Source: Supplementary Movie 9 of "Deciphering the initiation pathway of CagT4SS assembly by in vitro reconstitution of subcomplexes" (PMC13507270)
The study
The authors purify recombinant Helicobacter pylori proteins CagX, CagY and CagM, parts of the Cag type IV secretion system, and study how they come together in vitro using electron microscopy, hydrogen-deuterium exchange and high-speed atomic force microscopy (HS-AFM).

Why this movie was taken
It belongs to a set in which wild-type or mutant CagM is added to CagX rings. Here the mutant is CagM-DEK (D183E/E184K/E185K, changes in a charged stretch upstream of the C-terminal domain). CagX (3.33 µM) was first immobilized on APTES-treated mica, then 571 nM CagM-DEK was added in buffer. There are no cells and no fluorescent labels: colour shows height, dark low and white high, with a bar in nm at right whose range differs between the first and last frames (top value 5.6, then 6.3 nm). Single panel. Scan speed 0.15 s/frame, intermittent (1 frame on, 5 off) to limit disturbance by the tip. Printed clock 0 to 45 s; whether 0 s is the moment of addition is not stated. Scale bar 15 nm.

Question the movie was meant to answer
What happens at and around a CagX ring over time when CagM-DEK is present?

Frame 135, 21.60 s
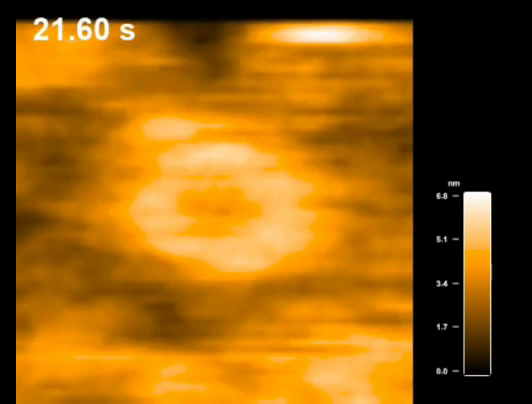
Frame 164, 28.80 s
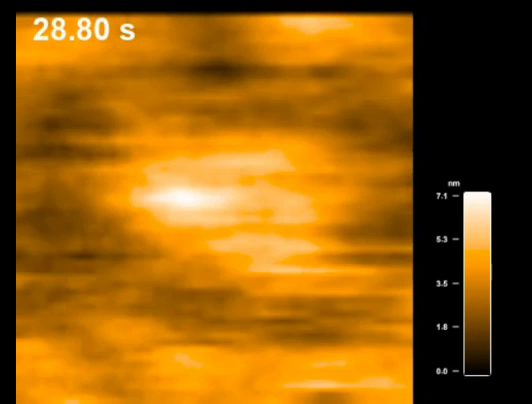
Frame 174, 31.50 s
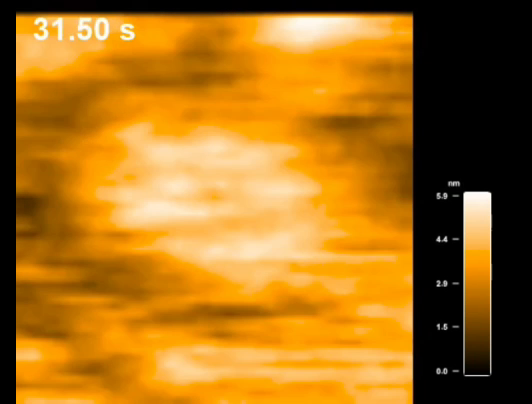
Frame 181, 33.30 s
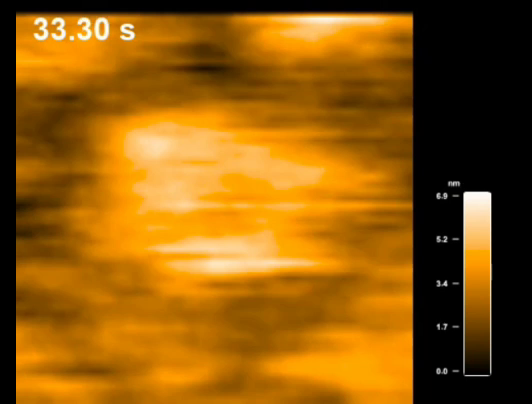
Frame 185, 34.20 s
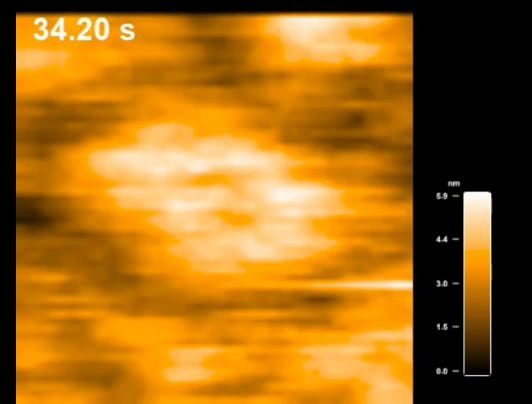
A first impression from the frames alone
A particle arrives at the upper arc and the ring later becomes lopsided at that same corner. Seen: a separate particle sits outside the upper arc at 21.60 s and is continuous with the rim at 22.50 s. A lobe or corner is there again at 25.20-26.10 s and in many scans from 31.50 to 41.40 s. The long axis, roughly level in most earlier ring scans, becomes diagonal in several later ones (22.50, 34.20, 40.50 s). The lobe is absent at 27.00 s. Inference: the arrival could be a partial, reversible docking of CagM-DEK that biases the later shape, or a CagX segment that came loose there. If it is docking, the mutant can nucleate at one site but not spread round the ring.

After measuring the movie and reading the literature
Mutant protein ring gains one recurring side lump
In the single ring filmed, a particle appears just outside one side at about 21.6 s and that side then bulges further out than before in most later scans, which fits the mutant protein docking there, although nothing identifies the particle and a shift of the ring's own protein is not ruled out.

Helicobacter pylori builds part of its Cag secretion machine from rings: CagX forms an inner ring and CagM assembles around it. The DEK mutant of CagM binds CagX but assembles poorly with itself. Did a particle seen beside the CagX ring at 21.6 s dock and leave the ring lopsided?

First, what is missing. There is one ring, one arrival, no label and no image before addition. A CagX-only ring under the same intermittent scanning was not available. Identity and cause are therefore untested.

The observation itself holds. I decoded height in 51 distinct scans and measured twelve sectors 10-15 nm from the ring centre. In the upper-left sector all 24 earlier scans lay at 0.7-1.4 nm; the 21.6 s scan read 2.4 nm, and 21 of 27 later scans exceeded the earlier maximum. The sector just below it on the left rose in 17, the other ten in 0-2. Re-fitting the centre kept the main sector (19 of 27) but not its neighbour. The outline there passed 12.5 nm in 1 of 24 early and 22 of 27 late scans. A dip separates particle and rim at 21.6 s and is lost in the next scan. A search-corrected shuffle gave p = 0.001-0.022, but the best step time shifted with centring.

Several measurements go against a strong reading. Other sectors had long rims from the start. The opposite rim draws in. Late scans carry no memory from one to the next, so a long stay is not shown. Ring volume did not rise, though noise exceeds one particle. The axis tilts only 9 degrees.

On one CagX-only ring the same score was 0.33-0.50, against 0.71-0.82 here, with its strongest change at the same angle. Wild-type CagM scored 0.77-0.86; NTD-EK matched in 1 of 12 overlapping windows and 0 of 3 separate ones. Nothing is shown to be special to DEK.

I put local, reversible CagM-DEK docking at about 50%. The main rival is deformation of the soft CagX ring, which the authors show breaking under the tip. The claim that DEK can start but not spread is not supported by one ring, and Supplementary Fig. 15 groups DEK under 'Less intact ring'.

The paper already reports DEK coupling to CagX without an intact outer ring. I could not view Fig. 3f. What remains new is the time course of one site on one ring. The authors' sector kymograph on many DEK and CagX-only rings under matched scanning would settle it.

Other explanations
1. Displaced CagX segment or diagonal shear of a soft ring, about 30%. FOR: lower-right rim draws in as upper left extends, flat volume, CagX rings deform and break under the tip. AGAINST: at 21.6 s the ring is complete and round with a separate body outside; CagX alone scored 0.33-0.50, but that control is 1 ring, about 7 s, continuous scans and an approximate colour scale.

2. Surface particle (loose CagX or debris) moved next to the ring, about 14%. FOR: a lower-left surface particle (about 2 nm) is last clearly raised at 18.9 s and low by 20.7 s. AGAINST: no track, about 31 nm apart.

3. Registration, scaling or scan artefact, about 6%. FOR: the step time depends on centring; frames are shifted up to 16 px from 17 s with a baseline jump at 17.1 s. AGAINST: neither falls at 21.6 s; the sector excess survives centre re-fitting in 19 of 27 scans; streaks run horizontally.

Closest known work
Nearest: PMC13507270 (source, opened in passages). Same proteins and movie; already reports DEK coupling to CagX, a less intact ring by EM, and repeated CagM on/off by sector. Left as new: only the time course of one DEK site on one ring.
PMC11024343 (opened in passages): delta-cagM complexes lose the organised outer membrane cap while the periplasmic ring stays; static, native complexes.
PMC7496922 (opened in passages): HS-AFM tip disrupts even streptavidin-biotin; different molecules, same caution.
PMC5684232, PMC10823521, PMC7511236, PMC13417560: search abstracts only, not opened; other complexes, or Cag structure and genetics, no HS-AFM of partial CagM docking in those abstracts.

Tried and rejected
Net volume gain: none seen, insensitive. Long stay of one molecule: no scan-to-scan correlation in the late sector (-0.09 and 0.04). Lobes being confined to this corner: rejected, other sectors have long rims from the start. DEK-specific effect: not supported, since wild type scored 0.77-0.86 and NTD-EK matched in 1 of 12 windows; my first version overstated how often NTD-EK matched. Abrupt axis switch: only a 9-degree mean tilt. Field drift and colour scaling: too small or corrected. Vanished lower-left particle as the source: no track. 'Cannot spread round the ring': not testable on one ring and in tension with Supplementary Fig. 15.

